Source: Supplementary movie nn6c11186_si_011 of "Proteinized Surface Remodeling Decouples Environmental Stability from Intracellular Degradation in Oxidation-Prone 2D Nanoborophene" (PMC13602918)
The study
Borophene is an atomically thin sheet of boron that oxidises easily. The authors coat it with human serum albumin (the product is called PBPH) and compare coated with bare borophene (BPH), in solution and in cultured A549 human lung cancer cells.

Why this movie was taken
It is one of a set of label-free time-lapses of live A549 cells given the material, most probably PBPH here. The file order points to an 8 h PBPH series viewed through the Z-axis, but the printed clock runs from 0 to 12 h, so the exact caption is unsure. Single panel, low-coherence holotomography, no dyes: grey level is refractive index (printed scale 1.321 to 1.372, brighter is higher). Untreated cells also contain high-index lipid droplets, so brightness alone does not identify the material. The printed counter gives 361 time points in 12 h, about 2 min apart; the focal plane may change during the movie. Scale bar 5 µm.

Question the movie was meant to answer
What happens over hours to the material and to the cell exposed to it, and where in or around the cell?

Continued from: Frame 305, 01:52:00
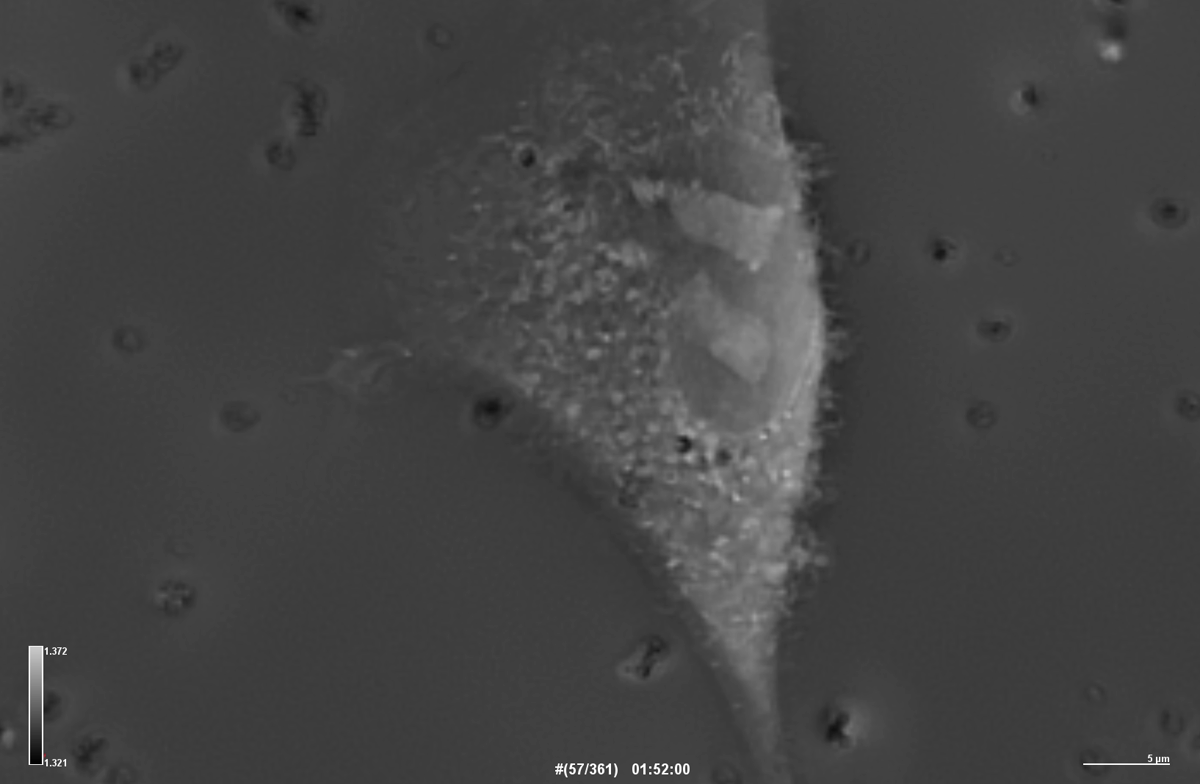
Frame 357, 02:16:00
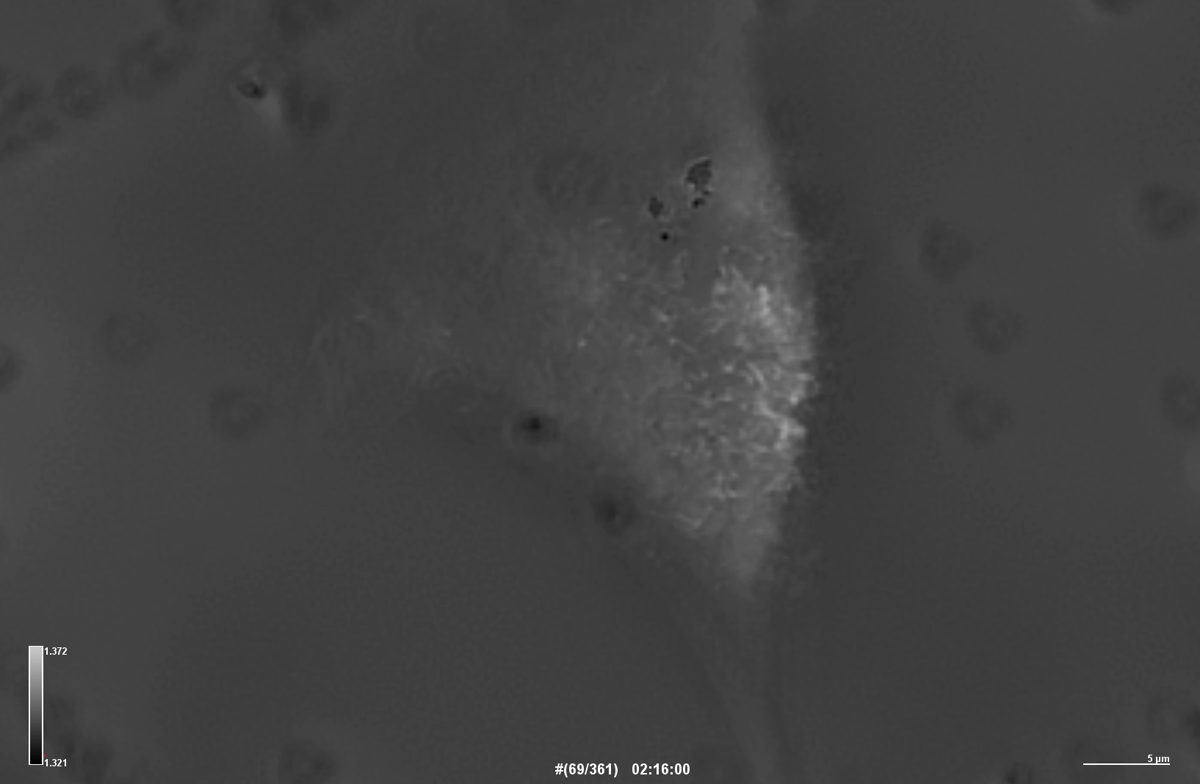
The cell still carries particles on its upper surface. By 01:54–02:00 dark grains lie over the nuclear region, and as focus rises to the microvilli at 02:16 they form a sharp, grainy cluster with two small satellites, about 5 µm from the microvillar flank. If this is the original side cluster, cortical flow has carried it inward and broken pieces off; a newly landed particle is possible. The perinuclear body stays visible beneath as a blurred disc several micrometres away, so cluster and body are two different things at different depths: one on the surface, one probably inside.

Between 02:04 and 02:12, several small dark bodies still crowd the tail-side nuclear pole and seem more numerous than at 01:52, consistent with gathering endocytic compartments or a different depth.

Along the tail edge, one particle moves roughly 2.5 µm toward the cell, mostly by 02:00, then holds; its neighbour remains at the margin, so its uptake is unsupported. The pointed corner extends again by 02:12 with a particle at its tip, probably actin-driven sampling. I see no blebbing.

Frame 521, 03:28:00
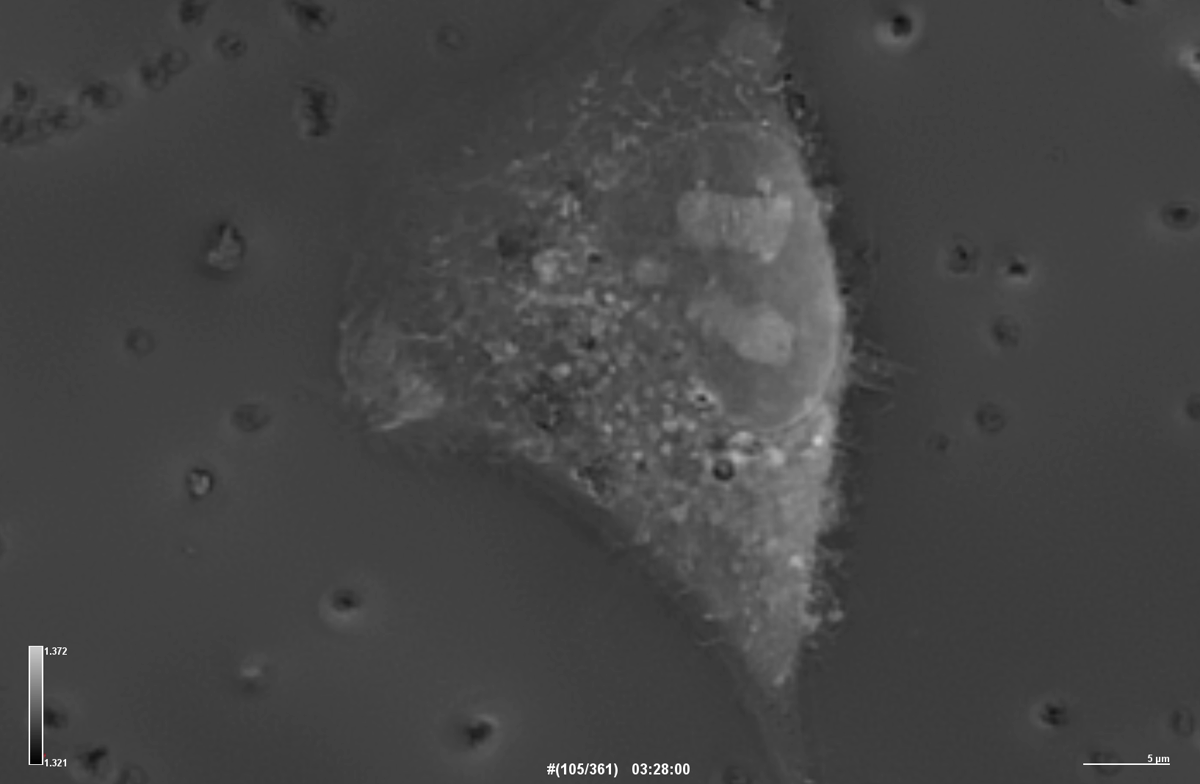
The cell is probably hauling the two tail-edge clusters onto its upper surface. Near the margin at 02:16, they lie sharp among the microvilli by 02:52–03:04, and by 03:16 the larger sits a few micrometres inside the edge, which inward flow of cortical actin could produce. At 03:28, with focus down in the cytoplasm, dark, mottled patches lie roughly beneath both. These may be shadows, as before, or early engulfment, so uptake is still unproven.

The cluster over the nucleus does the opposite. It strings out into pieces by 02:40, then drifts about 5 µm toward the microvillar flank, with probable remnants at that margin by 03:28. This weakens my idea of steady inward flow carrying it; surface transport here is evidently local and reversible.

Deeper down, a round, ringed, low-index body about 1.4 µm wide sits at the tail-side nuclear pole among dense granules, probably an endocytic vacuole. The two large, bar-like nuclear bodies are nucleoli, not separating chromosomes, because the nuclear envelope is intact. The pointed corner carries a folded, probably actin-rich ruffle, and I see no blebbing.

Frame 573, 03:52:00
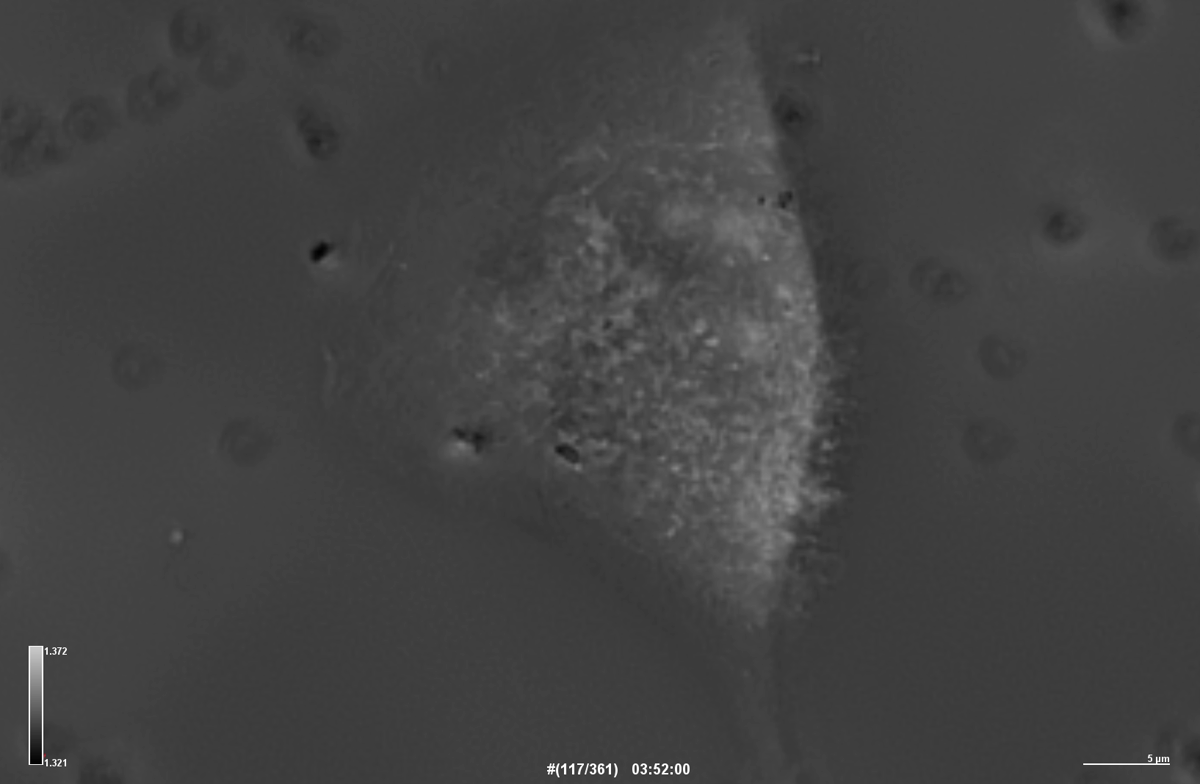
The cell is holding the two tail-edge clusters on its upper surface rather than having engulfed them by 03:28. As focus rises, they become sharp among the microvilli by 03:40, almost directly over the dark, mottled cytoplasmic patches, so those patches were probably mainly shadows. Shallow membrane cups or small internalised fragments remain possible.

The clusters' attachment looks flexible. Relative to a nucleolus, the larger shifts about 2 µm inward by 03:44 and back by 03:48, perhaps tugged by microvilli and cortical actin, while the smaller ends only about 1 µm away. By 03:52 the larger is no longer distinct, and a grainy particle sits about 5 µm toward the pointed corner; it may have slid or detached there, or this may be a newcomer.

At 03:32 the corner ruffle was still folded, and two low-index bodies lay at the tail-side nuclear pole, probably vacuoles. The nucleus and nucleoli then fade because of the higher focus. I see no blebbing.

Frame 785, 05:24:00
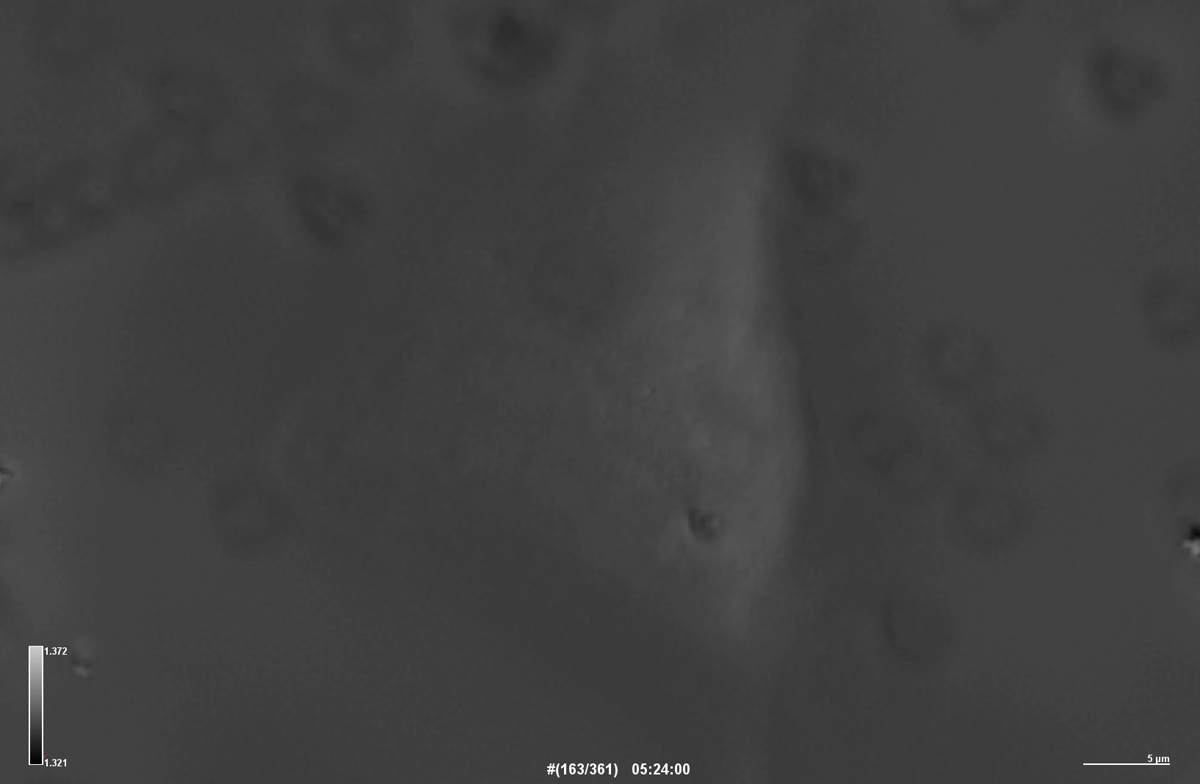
The cell is carrying loose clusters across its upper surface rather than taking them in. The one that can be followed lies about 14 µm from the microvillar flank at 03:52 and about 5 µm away at 05:24. Measured against particles on the dish, it travels roughly 7 µm, mostly between 04:06 and 05:10, assuming it is the same cluster throughout. That slow, fairly directed travel suggests cortical actin flow or microvilli passing it along, although passive sliding is possible.

When focus rises above most microvilli at 04:22 and 05:10, the cluster stays distinct while the cell fades, strong evidence that it sits outside the cell. Two pieces travel together: they lie about 2.5 µm apart at 04:22, up to 5 µm apart around 05:00 and about 2 µm apart at 05:10, after which only one is clear. They may be halves of a loose aggregate, or the two tail-edge clusters moving side by side. An earlier cluster drifted the same way, making surface transport less random than I suggested.

The perinuclear body remains below as a blurred dark disc, hardly moving while the clusters pass. The microvilli still rearrange at 04:38–04:54. I see no blebbing, but the nucleus is out of focus, so its health cannot be judged.

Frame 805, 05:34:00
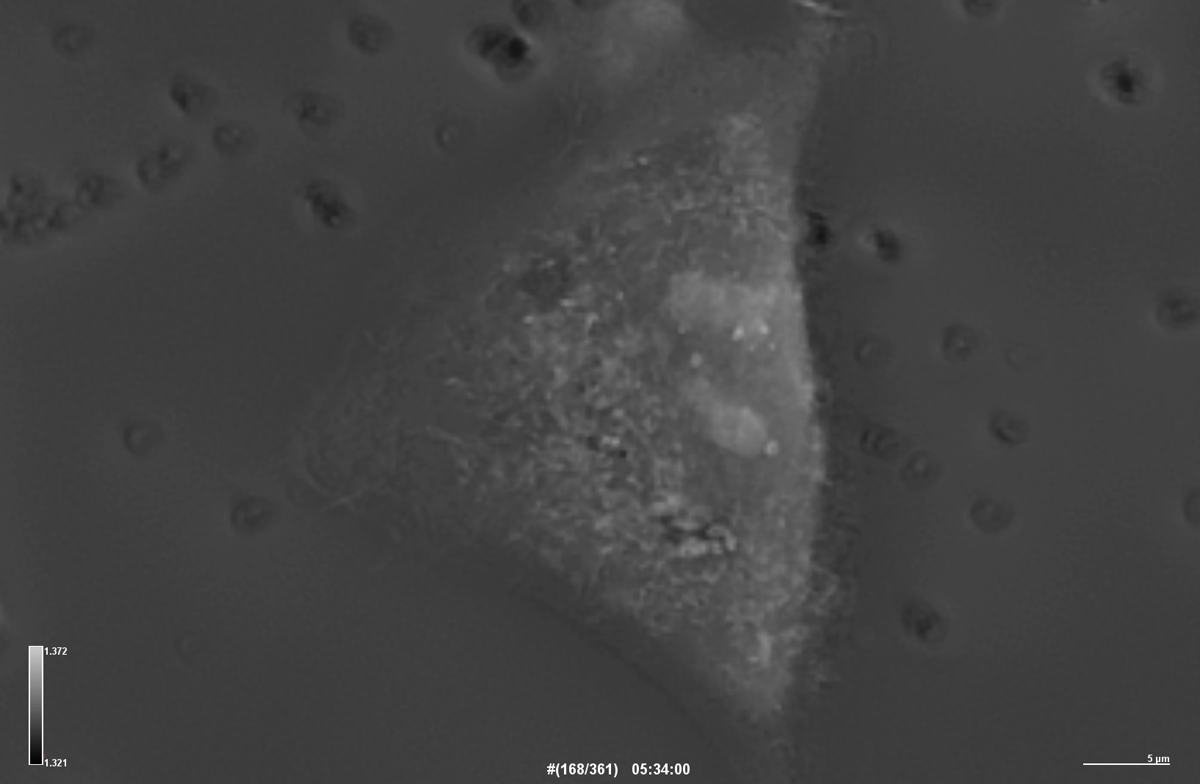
The cell starts to push out its broad end while a cluster still rides on its upper surface. From about 05:30 a dense, folded sheet appears at the broad end, opposite the tail, probably an actin-driven ruffle or lamellipodium.

Until 05:30 the carried cluster is a compact grain about 1 µm wide at the microvillar tips. As focus descends, a mottled patch up to 4 µm long replaces it at nearly the same place, 6–7 µm from the microvillar flank. By 05:34, at a plane that also shows nucleoli, the patch contains sharp dark pockets bordered by curved dense strands. Shadow alone fits such sharp detail poorly. Membrane folds gripping the aggregate, early endocytic cups or vacuoles already beneath it are all possible, because this plane also grazes the sloping, microvilli-covered surface, so enclosure is not proven. The cluster's travel has paused, if this is the same material.

A second small cluster, seen toward the cell's thinner side at 05:30, may correspond to the dark specks about 2–3 µm away at 05:34.

The two large, smooth nucleoli are intact, with bright puncta nearby, probably lipid droplets over or beside the nucleus. I see no blebbing or nuclear fragmentation, so obvious injury is absent after 5.5 hours.

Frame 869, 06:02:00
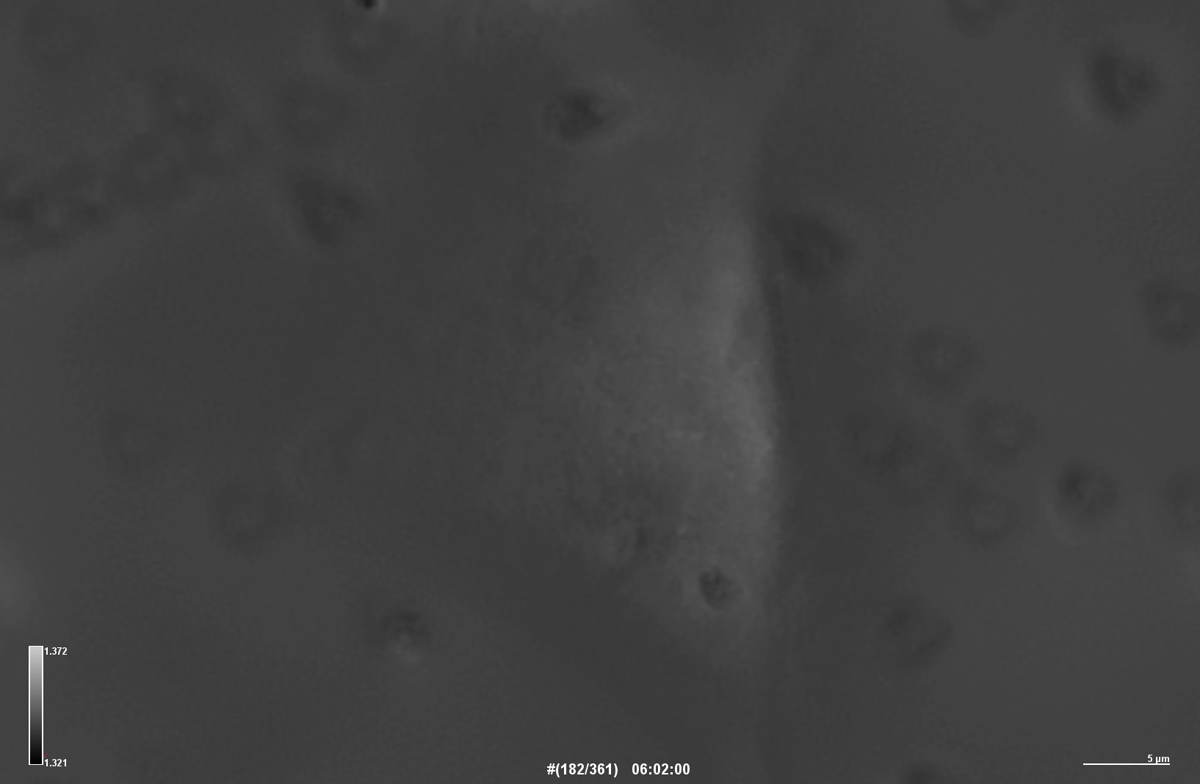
The cell advances its broad end behind a wide ruffle while a long-lived compartment stays beside its nucleus. From 05:40 to 05:58 a folded, dense sheet about 14 µm wide spans the broad end, probably a lamellipodium with ruffles, and a particle lies against it at 05:58.

From 05:40 to 05:52 a sharp low-index body, about 1.5 µm wide and wreathed in dense granules, persists on the nuclear side away from the microvillar flank. It sharpens out of the blurred disc that marked this place minutes earlier, so it is probably the body seen at 01:34, kept for hours rather than formed anew; the granules could be lysosomes or lipid droplets clustering around it. By 05:52 two round, low-index bodies lie at the nuclear pole below the 05:34 mottled patch. They are probably intracellular at this depth, so vacuoles may explain part of that patch, but PBPH inside them is unproven.

At 06:02, with focus above most of the cell, a compact particle stays sharp about 3 µm from the patch. It is therefore probably outside, either the carried cluster, which would weaken the engulfment reading, or a newcomer.

The nuclear envelope is smooth and the nucleoli intact through 05:52, without blebbing; the later fading reflects focus.

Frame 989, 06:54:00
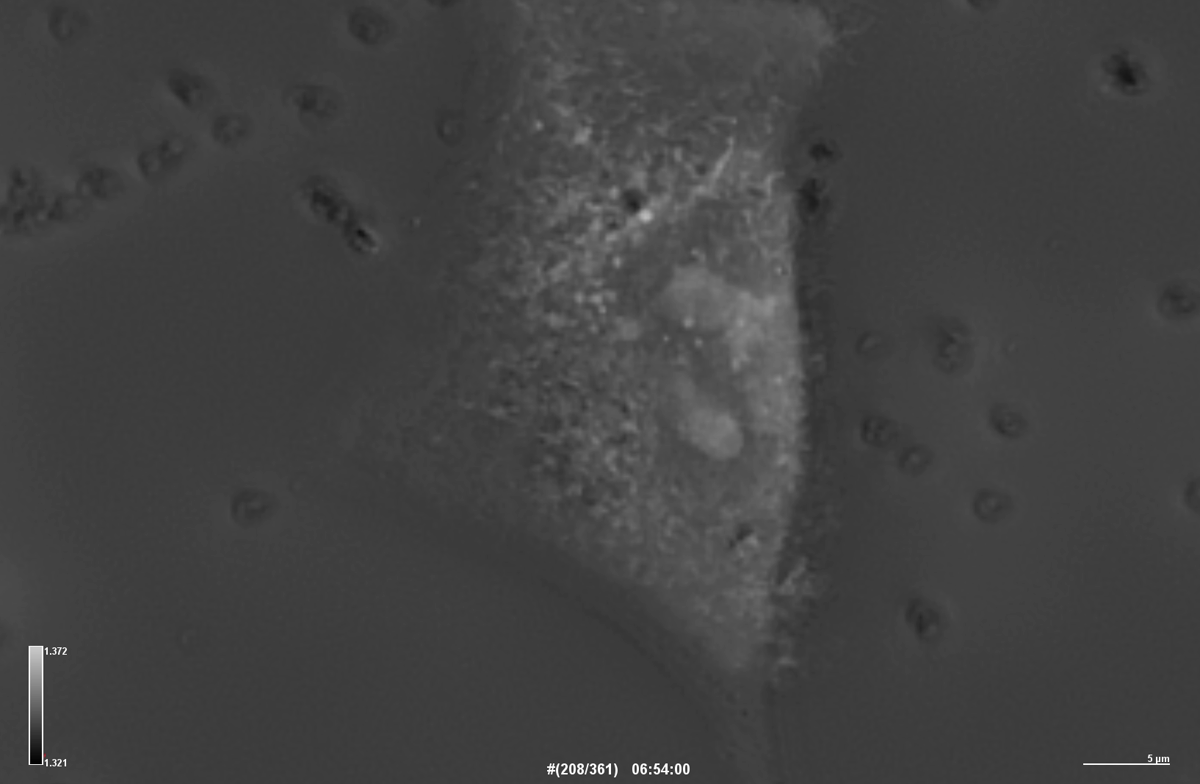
The cell extends its body toward the broad end while it keeps a compact particle near its surface. Where the ruffled sheet stood earlier, cytoplasm covered with microvilli now fills in by 06:28–06:54, well beyond the nucleus, and granules become clear there. The nucleus has not yet followed: it stays within about 1 µm of its place relative to the dish.

From 06:28 to 06:54, the particle moves roughly 1.5 µm closer to the nearer nucleolus, probably through cortical actin flow. It shrinks to a slit-like dark body with a dense rim, still sharp at a depth that also shows nucleoli. Early enclosure is possible, but this plane also cuts the sloping, microvilli-covered surface, so the particle could still be outside.

A second cluster probably settles onto the upper surface at the broad end. It lies among microvilli by 06:28, frays into specks by 06:38, then can no longer be followed. The round dark body, about 1 µm wide, beside the nucleus at 06:54 may be a vacuole; descent from that cluster is unproven. Another aggregate stays against the flank and resolves as two pieces.

As focus descends, the nucleoli emerge intact, with small dense puncta probably representing lipid droplets. I see no blebbing, so nearly seven hours have caused no obvious injury.

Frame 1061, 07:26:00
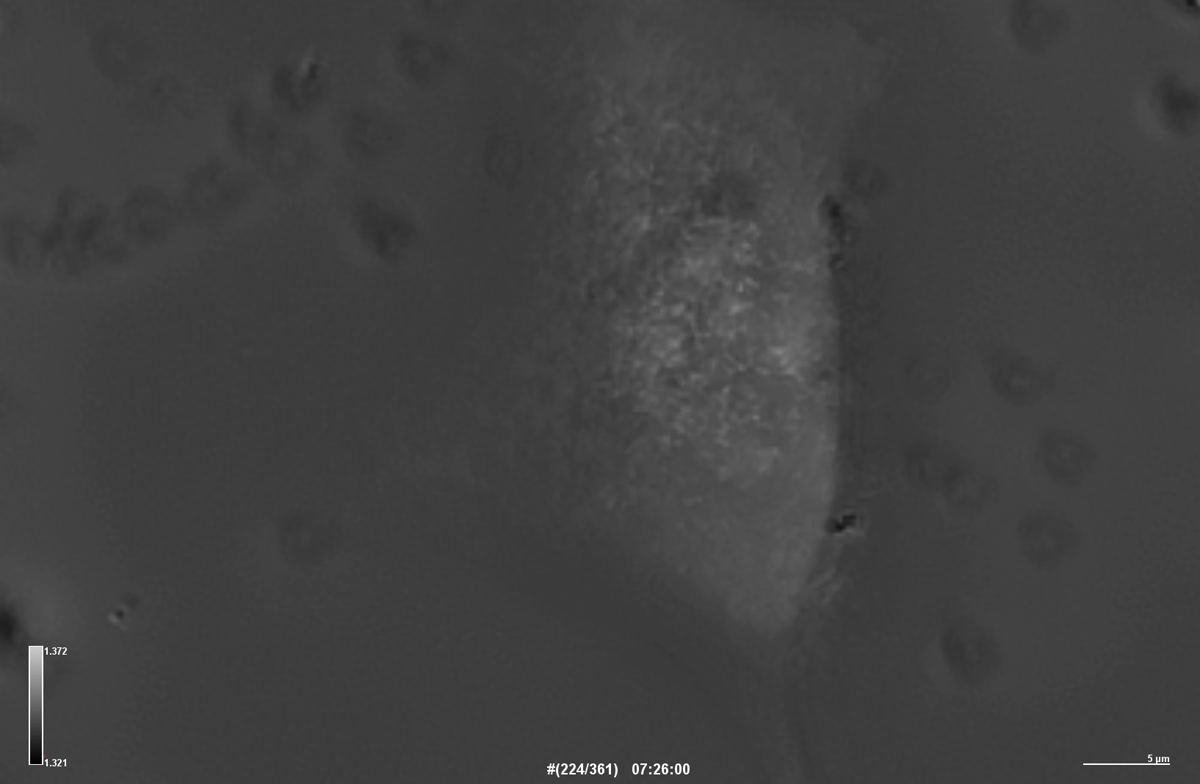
The cell has not taken in the compact particle near its nucleus. Instead the particle travels back to the cell edge, which corrects my suggestions of early enclosure and steady inward transport. From about 3 µm inside the flank at 06:54 it works outward unevenly, and by 07:26 it sits at the margin, also about 2 µm further along toward the nuclear region, assuming it is one particle throughout. It stays sharp among the upper microvilli from 07:10, so it is probably outside. It turns from compact to bar-shaped and back within minutes, suggesting a flexible tether, perhaps microvilli.

The flank aggregate holds its place for the whole half hour, while another particle is seen beside it only at 07:06.

The dark body beside the nucleus looks ring-like at 07:00, with irregular dark pockets nearby at 07:06, probably rearranging vacuoles. Nucleus and nucleoli are intact until focus rises after 07:06, and I see no blebbing. The final displacement is shared with the dish particles, so it is not migration.

